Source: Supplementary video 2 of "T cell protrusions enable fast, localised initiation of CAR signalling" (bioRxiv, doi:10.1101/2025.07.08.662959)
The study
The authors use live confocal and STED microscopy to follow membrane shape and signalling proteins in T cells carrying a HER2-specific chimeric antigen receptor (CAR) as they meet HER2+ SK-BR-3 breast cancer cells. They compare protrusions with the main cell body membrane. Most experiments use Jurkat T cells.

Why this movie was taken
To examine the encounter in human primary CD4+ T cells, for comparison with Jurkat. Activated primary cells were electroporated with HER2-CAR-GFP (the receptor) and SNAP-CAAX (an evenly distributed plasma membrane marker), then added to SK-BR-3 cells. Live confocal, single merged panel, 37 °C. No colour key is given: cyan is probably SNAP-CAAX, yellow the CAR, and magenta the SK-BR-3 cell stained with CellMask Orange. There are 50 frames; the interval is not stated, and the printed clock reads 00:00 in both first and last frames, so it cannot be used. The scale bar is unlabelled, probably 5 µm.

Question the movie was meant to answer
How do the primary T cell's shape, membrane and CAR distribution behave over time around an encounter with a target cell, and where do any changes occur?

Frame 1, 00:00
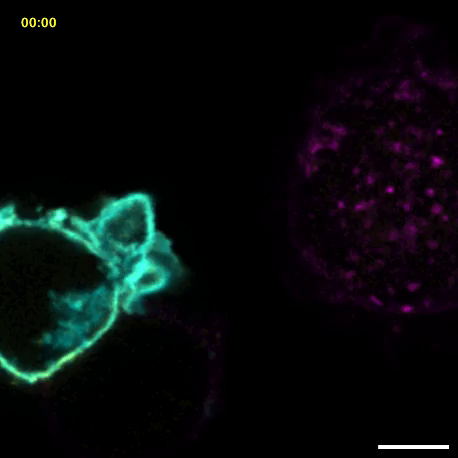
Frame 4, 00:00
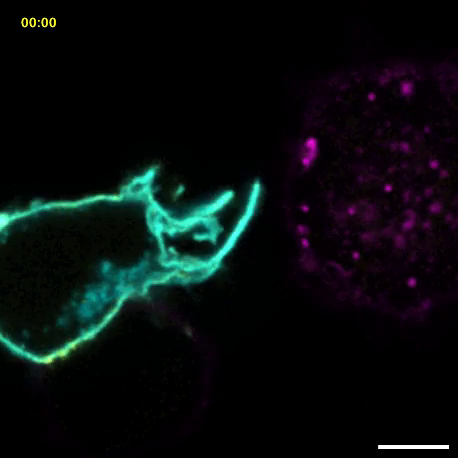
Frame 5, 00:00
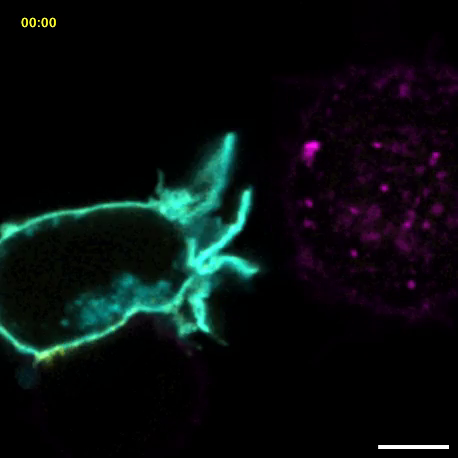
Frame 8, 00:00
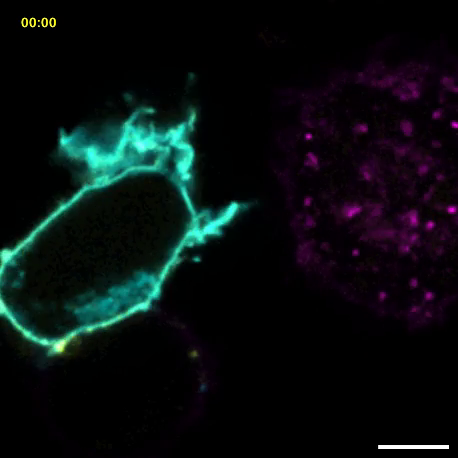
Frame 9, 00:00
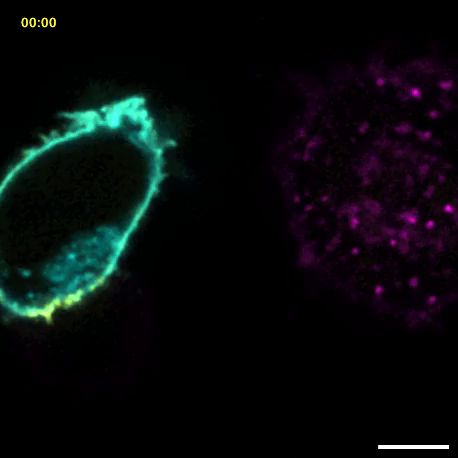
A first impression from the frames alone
Exploratory protrusions are poor in CAR relative to SNAP-CAAX before they become CAR clustering sites. Seen: sheets and blades look consistently SNAP-CAAX-dominated, whereas smooth body membrane carries a higher relative CAR signal. The same kind of process later forms the brightest CAR spots at the target. Inference: CAR may be partly excluded from or slow to enter freshly built lamellae, so clustering there would start from a low-CAR background; or SNAP-CAAX may be enriched in protrusions. Double membranes should raise both markers, so folding alone does not explain the ratio, though display saturation may exaggerate it.

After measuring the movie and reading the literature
Searching T cell blades look mildly receptor-poor
In one human T cell filmed before it grips a cancer cell, the exploring sheets and blades show less engineered receptor per unit of membrane marker than the cell's sides, but the receptor is also graded over the whole cell, so how much of the shortage belongs to the blades themselves is not settled.

What could not be tested comes first. There is one primary cell, one membrane marker and only processed display pixels: background-subtracted and blurred, then compressed. No FRAP, tailless CAR with marker, or second marker in this cell exists here. The cause is therefore untested.

The T cell probes its target with sheets and blades before visible receptor (CAR) clustering. The first reader saw these as rich in SNAP-CAAX and poor in CAR. I measured red (CAR) over blue (SNAP-CAAX), because green saturates. The observation holds. Protrusions stay near 0.27 against 0.28-0.41 on the flank, lower in 15 of 16 frames, or 11 of 12 with enough flank pixels. At equal marker brightness CAR is 25-35% lower, so marker saturation is not the cause. The gap did depend on segmentation: a cruder one made it smaller, with two reversed frames.

The smooth membrane is itself graded: 0.27-0.28 facing the target, 0.31-0.34 on top, about 0.4 at the rear, 0.53-0.60 beside a faint neighbour. Large blades sit mostly at the front, so part of the contrast comes from position. The gap also narrows when the cell rounds up in frames 14-16.

How much belongs to the blades is unsettled. Against membrane within 60 pixels, blade roots included, the median is 0.93, below 1 in 24 of 40 objects. Against smooth membrane in the same frame it is about 0.71, below 1 in 18 of 19 usable pairs; near-front pairs are 0.75-0.92, and the top blade of frames 11-13 is 0.6-0.7. These last numbers count against a pure gradient.

Jurkat movies show a smaller, less regular effect: 0.94 in video 1 (5 of 9 frames below 1) and 0.96 in video 3 (5 of 6 well-segmented frames), with some matched-brightness bins 10-19% low and one reversed. Against Lck, CAR was lower in 5 of 5 hand-placed blade boxes in one cell, a weak argument that the marker alone is not responsible.

The authors plot the comparison in Jurkat and find CAR matching CAAX in resting protrusions and about 0.95 v 0.92 in non-contacting protrusions and body. For this cell the caption says no preferential localisation, without a plot; the EMBO J version says neither to nor out of protrusions.

Verdict: a real, modest ratio difference in one cell, from a whole-cell gradient plus a local blade deficit of unsettled size. Exclusion or slow entry is possible, not shown.

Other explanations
(a) Real local shortage of CAR (exclusion or slow entry) as the main cause in this cell, about 25%. For: same-frame smooth pairs 18 of 19, matched brightness, top blade, CAR/Lck 5 of 5 boxes. Against: body within 60 px gives 0.93 with 16 of 40 objects above 1; frame 15 equal; authors' Jurkat plots show no deficit. Exclusion and slow entry cannot be told apart.
(b) Flank CAR raised by vesicles or GFP background under the membrane, about 15%, possibly contributing to all the ratios, including CAR/Lck. For: interior R about 5. Against: subtraction moves the ratio only from 0.69 to 0.72.
(c) SNAP-CAAX enriched in blades, about 5%. For: no second marker in this cell. Against: CAAX matches CAR in Jurkat; CAR/Lck dips too (crude).
(d) Display, compression or rolling-ball subtraction alone, about 5%. Against: matched-brightness test. Exact ratios are unreliable because channels were background-subtracted.
(e) Channel motion: area sums should cancel it.

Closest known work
Nearest, opened by keyword: PMC13187322 (EMBO J version), same CAR, marker and cell; states no localisation to or out of protrusions, quantified in Jurkat. Left as new: only the measured deficit and the front-rear gradient in this one primary cell. PMC12265740 (bioRxiv copy): not opened under this id, read through the DOI. PMC6679585 (opened by keyword): C. elegans filopodia and folds explain apparent enrichment when two membrane probes are compared; same caution, opposite sign. PMC9163104 (opened by keyword): MUC1 redistributed by curvature relative to CAAX or CellMask in U2OS and HeLa, about 0.9 at nanopillars; similar ratio method, but MUC1 prefers protrusions. PMC2965768 and PMC3619129 (abstracts only): uropod-enriched proteins in polarised T cells, a known rear-front class; not CAR.

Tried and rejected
First segmentation took front ruffles into the body, gave a smaller gap and two reversed frames; replaced by a larger opening, so the size of the gap depends on segmentation. Interior subtraction in the lower Golgi-side sector gave impossible ratios (median 1.2); pairs drawing on it are left out of the 19. G-based ratios dropped because G saturates. Video 3 frames 4-6 badly segmented. Post-contact protrusion ratios not used, because flank bands then include the synapse. My earlier wording, that only a small local deficit remains beside target-facing blades, is withdrawn: the smooth-membrane pairs speak against it. Literature searches on leading-edge CAR, TCR or CAAX found nothing closer.

